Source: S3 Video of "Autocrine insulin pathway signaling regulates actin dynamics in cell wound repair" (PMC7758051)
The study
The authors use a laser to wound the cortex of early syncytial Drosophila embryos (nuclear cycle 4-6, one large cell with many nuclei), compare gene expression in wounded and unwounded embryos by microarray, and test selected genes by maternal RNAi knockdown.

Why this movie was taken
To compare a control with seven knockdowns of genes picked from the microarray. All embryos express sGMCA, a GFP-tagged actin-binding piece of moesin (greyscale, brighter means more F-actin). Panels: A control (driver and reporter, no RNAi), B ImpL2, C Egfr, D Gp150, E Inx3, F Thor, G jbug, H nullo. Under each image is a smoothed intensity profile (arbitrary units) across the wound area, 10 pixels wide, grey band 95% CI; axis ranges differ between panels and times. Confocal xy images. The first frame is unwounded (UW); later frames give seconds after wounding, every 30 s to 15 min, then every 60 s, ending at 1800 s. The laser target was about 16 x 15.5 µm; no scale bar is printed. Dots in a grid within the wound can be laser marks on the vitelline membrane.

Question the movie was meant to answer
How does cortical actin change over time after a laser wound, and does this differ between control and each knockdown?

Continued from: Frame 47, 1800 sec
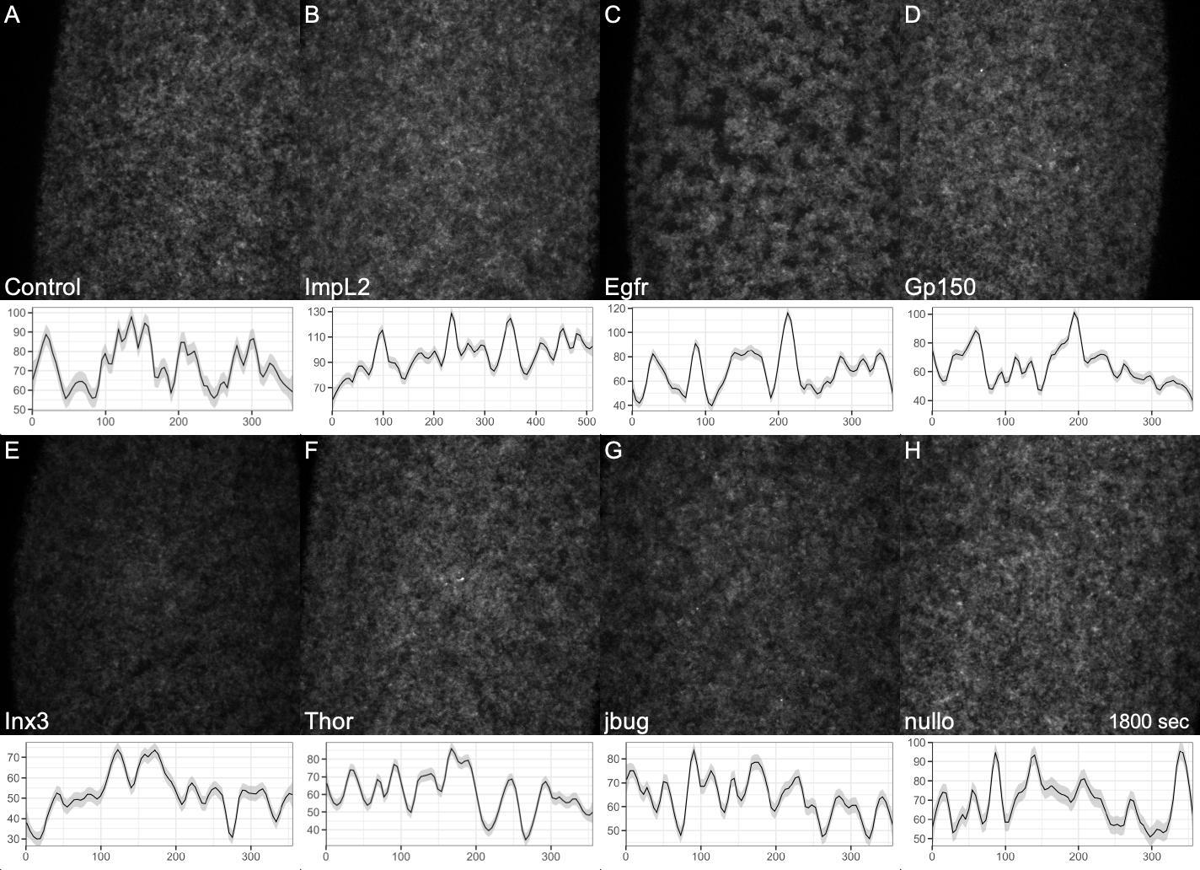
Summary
The syncytial embryo seals a hole in its cortex by gathering F-actin at the wound edge, drawing it inward, rebuilding cortex across the gap and then dismantling the excess. The meshwork is even before wounding and broken at 0 s. All eight wounds widen by 30 s, probably because a tensed cortex recoils. By 60 s the control has reversed this and has a ring, while Thor, Egfr, jbug and nullo are still wide. By 90 s a broad actin halo surrounds every wound except nullo's. The control ring narrows into a dense disc by 210–270 s through contraction, filament turnover at its inner edge, or both; sGMCA cannot separate these. The knockdowns vary in ring timing, gap filling and plug formation between 90 and 660 s. From about 480 s the control disassembles its disc, fading to a broad patch by 840 s that weakens, briefly returns and blends in by about 1620 s. Inx3 clears its dense plug last; it and Thor keep faint rises at 1800 s. By then all wounds are filled, although Egfr's cortex is broken into islands.

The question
The movie partly answers it. Control actin goes from ring to disc to patch to meshwork (60, 270, 840, 1800 s), and the buffer-injected control in a companion movie follows a similar course. Every knockdown departs from this in its single embryo: Thor and nullo lack a clear ring at 120 s; ImpL2 makes a mound and plug without a clear ring; Egfr and jbug stall with open centres at 270 s; Gp150 has a thin ring that closes into a fraying plug; Inx3 makes a delayed ring and keeps its plug past 840 s. Expansion is a weaker distinction: published control wounds expand about 1.7-fold in area (PMC10036328), and only Thor (about 3.5-fold), Egfr and jbug (2-fold or more) clearly exceed that here. With one embryo each, these differences cannot be assigned to genes. Differing axes (ImpL2's profile spans more pixels), saturation near 255 and focus limit quantitative comparison.

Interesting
1. Gap filling can proceed without a strong closing ring: nullo's interior fills inside a wide ring (210 s), and jbug's fills after rim loss (480 s). Local assembly may work separately from contraction. Moderately confident; image actin, myosin and membrane in z-stacks while inhibiting Arp2/3, formins or myosin separately.

2. Healed sites brighten again: nullo near 720–900 s, ImpL2 near 1020–1080 s, Egfr near 1140 s, Gp150 near 1380 s, and control weakly by 1500 s. The nullo rise is confined to the old wound, whereas jbug's rises near 1020 and 1560–1620 s are largely cortex-wide. The site may keep altered cortex or Rho-family signalling that responds to the nuclear cycle. Moderate confidence in the pulses, low in the cause; image a nuclear marker and Rho-family activity reporters in many embryos, with unwounded controls.

3. Egfr's cortex opens gaps well beyond the wound from about 1080 s, coarsening into islands by 1800 s. GstD1 and GstD2 knockdown embryos in a companion movie do the same, so Egfr loss is not a necessary cause; cycle stage, embryo health or imaging stress are alternatives. The gaps are clear but their cause is uncertain; compare unwounded and wounded knockdowns, a second RNAi line and rescue.

